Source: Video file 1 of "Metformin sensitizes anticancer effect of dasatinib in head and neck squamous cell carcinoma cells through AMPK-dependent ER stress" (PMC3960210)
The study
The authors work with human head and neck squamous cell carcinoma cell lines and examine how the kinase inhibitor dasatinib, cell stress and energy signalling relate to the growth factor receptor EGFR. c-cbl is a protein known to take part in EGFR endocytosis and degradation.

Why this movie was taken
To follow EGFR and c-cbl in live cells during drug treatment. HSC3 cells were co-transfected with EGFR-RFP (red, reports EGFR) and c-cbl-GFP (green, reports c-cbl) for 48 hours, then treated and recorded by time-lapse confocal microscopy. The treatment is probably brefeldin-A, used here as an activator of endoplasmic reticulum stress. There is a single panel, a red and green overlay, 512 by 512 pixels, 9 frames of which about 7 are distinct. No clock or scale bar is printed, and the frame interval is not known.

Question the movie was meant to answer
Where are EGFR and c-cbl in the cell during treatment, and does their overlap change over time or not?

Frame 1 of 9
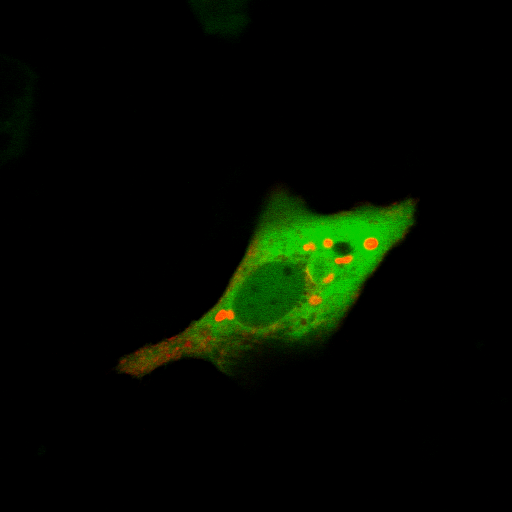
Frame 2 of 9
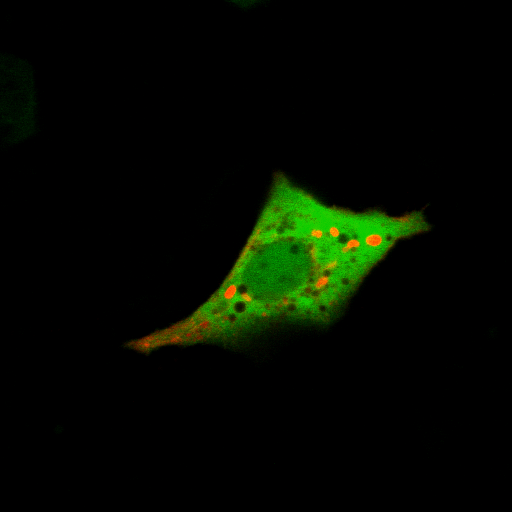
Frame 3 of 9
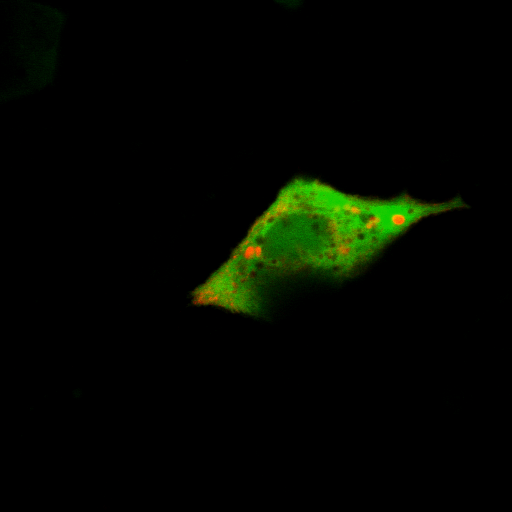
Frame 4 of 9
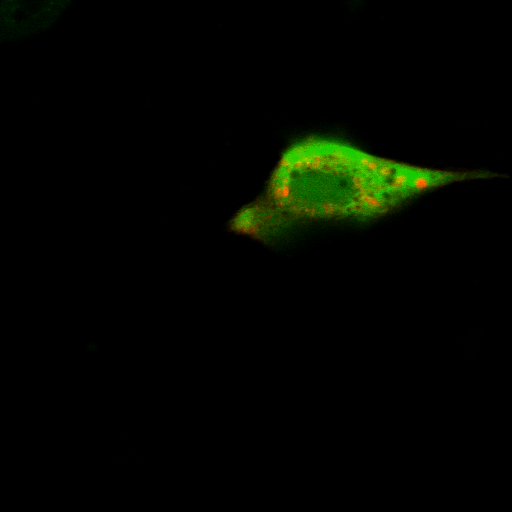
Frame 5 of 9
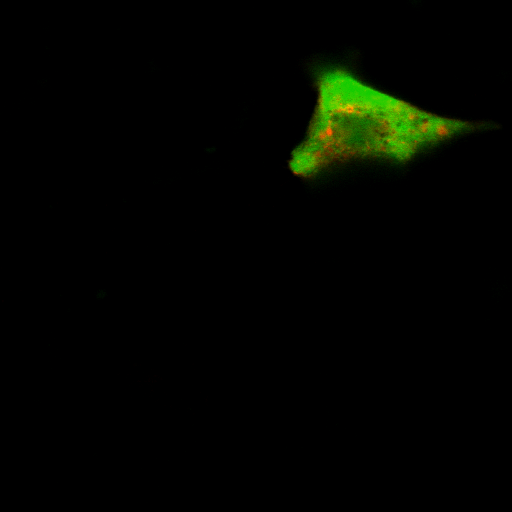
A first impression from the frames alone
The large bodies may be acidic compartments where RFP survives and GFP is quenched, which would bias the overlap reading. The bodies are intensely RFP-positive, and c-cbl-GFP is weaker inside most of them. From established knowledge, many GFPs lose fluorescence at lysosomal pH, whereas many red proteins are more acid-stable and resist proteolysis. c-cbl carried into the lumen with EGFR could therefore be invisible, and part of the red signal could be RFP left after EGFR has been degraded. The low c-cbl signal would then not exclude earlier delivery of both proteins. c-cbl on the cytosolic face should still fluoresce, so the lack of enrichment at small puncta remains informative. The identity and pH of these bodies are not known from the movie.

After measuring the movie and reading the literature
Red receptor bodies exclude green c-cbl; acidity untested
In one cancer cell, every sharply focused large body of red-tagged receptor holds less green c-cbl than the cytoplasm beside it, but vacuoles with little red show dips of similar depth, so simple exclusion is enough to explain it and loss of green light in acid is possible but untested.

EGFR is carried into endosomes and lysosomes while c-cbl works on its cytosolic side. The first reader asked whether large EGFR-RFP bodies are acidic, so that RFP survives, c-cbl-GFP goes dark and the overlap reading is biased. The tests that would decide this, neutralisation during imaging, LAMP1 and an EGFR ectodomain stain, cannot be run on this movie. Cause is therefore untested.

The observation holds for one cell. Green is lower than in the adjacent cytoplasm in 34 of 44 body measurements and in 20 of 20 sharply focused ones. Seven blurred or small bodies show no dip, and frames 4-5 contain no sharp bodies. The bodies are already there at 0 min.

The dip does not need acid. Red-poor vacuoles in the same cytoplasm have dips of similar depth, though 9 of 20 sharp bodies are darker than the vacuole median, the vacuoles were picked for darkness, and few match the larger bodies in size. They could be acidic too. Exclusion is sufficient, not proven. Seven of 20 sharp bodies have a slightly brighter green ring, against 5 of 67 vacuoles; weak c-cbl on the cytosolic face, gradients or bleed-through could all do this.

How much could it matter? My overlap coefficient follows the published curve in rank (rho 0.85). Filling bodies with surrounding green changes it by at most 0.03. Only a hypothetical concentrated hidden pool would flatten the rise (to 1.19 or 1.03, from 1.41). Body loss from the focal plane near the peak explains part of the rise at most: removing bodies leaves 1.28, and the frame-by-frame correlation is not significant.

At small puncta c-cbl is not enriched in frames 1-8, where a 10% injected enrichment would exceed chance, but it is in frame 9. The reader's statement holds for the requested frames.

The dasatinib movie, also one main cell, lacks large green-poor bodies, and there is no vehicle movie.

The paper plots the overlap for this cell and reports an increase; its pseudo-yellow mask covers most of the cell. The passages read do not raise the caveat. The caveat itself is in print, most directly in PMC3931630, with RFP persistence and GFP loss; the same laboratory later added a lysosome dye. The finding is a sound, known caution applied to one cell, with little visible effect and an open mechanism.

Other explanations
1. Acid-quenched or degraded luminal c-cbl-GFP as a material contributor, about 20%. For: EGFP pKa is 6.0 and jellyfish FPs are destroyed by lysosomal contents (PMC6032295); NH4Cl attenuates EGFR loss in the source's blots; 9 of 20 bodies are darker than vacuoles. Against: no consistent excess darkness; no pH probe.

2. RFP remnant after EGFR degradation in part of the red signal, about 40%; separate from the cause of the green dip. For: bright compact bodies at time 0 after 48 h expression, and RFP persistence in lysosomes is well documented. Against: resistance depends on the RFP family and the variant is not stated in the passages read; intact receptor in multivesicular bodies looks the same. In Fig. 1D the HSC3 EGFR band shows no obvious loss at 2 h of brefeldin by eye, so drug-induced loss need not be large during the movie.

3. Aggregated overexpressed EGFR-RFP as the identity of the bodies, about 20%. Would also exclude c-cbl; untested.

4. Display artefact as the source of the dip, below 5%: clipping hides contrast, and the channels separate.

The figures in 2 and 3 concern identity of the red signal and do not add up with the others.

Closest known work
Nearest caveat: PMC3931630 (opened in passages). Tag release, proteolysis and acid quenching are named as artefacts of lysosomal fusion proteins; tested with mCherry-NPC2 and TPP1, not EGFR or c-cbl. What is left as new is only its application to this cell, with the size of the possible bias.

PMC9385206 (opened in passages): mRFP accumulates in lysosomes while GFP is quenched or degraded; LC3 reporters.

PMC6032295 (opened in passages): EGFP pKa 6.0, protease resistance by RFP family; review.

PMC4494952 (opened in passages): nearest experiment, c-Cbl-GFP, EGFR-RFP and lysotracker every 15 min for 2 h in A549 cells with an HDAC inhibitor; no tag caveat in the passages read; figure not viewed.

PMC5244660 (opened in passages): intensity-based coefficients give falsely high values for different organelles.

PMC6533059 (search opening only): pH-reporting EGFR with an extracellular tag.

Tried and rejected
Claim that vacuoles dim at least as much as bodies: narrowed to similar depth, since 9 of 20 sharp bodies are darker. Claim of no bright rim: withdrawn, since 7 of 20 sharp bodies have a ring over 5% brighter than farther out.

Visible quenching bias: replacing green in bodies by the surrounding level changes overlap by at most 0.030 and the time course stays. This tests equal concentration only. Hypothetical twofold or fivefold luminal enrichment cuts the f1-to-f5 rise from 1.41 to 1.19 or 1.03, so a large hidden pool would matter; nothing shows one.

Small puncta: green at red puncta lies inside the random range in f1-8 (n=45-107 per frame), and an injected 10% enrichment exceeds it in all nine frames, narrowly in f6. In f9 the observed value is above the range (13.6 vs 3.9-10.9, n=51), against a flat 'no enrichment'. The dasatinib movie gives a weak positive, possibly bleed-through.

Duplicate frames: none, all nine differ.

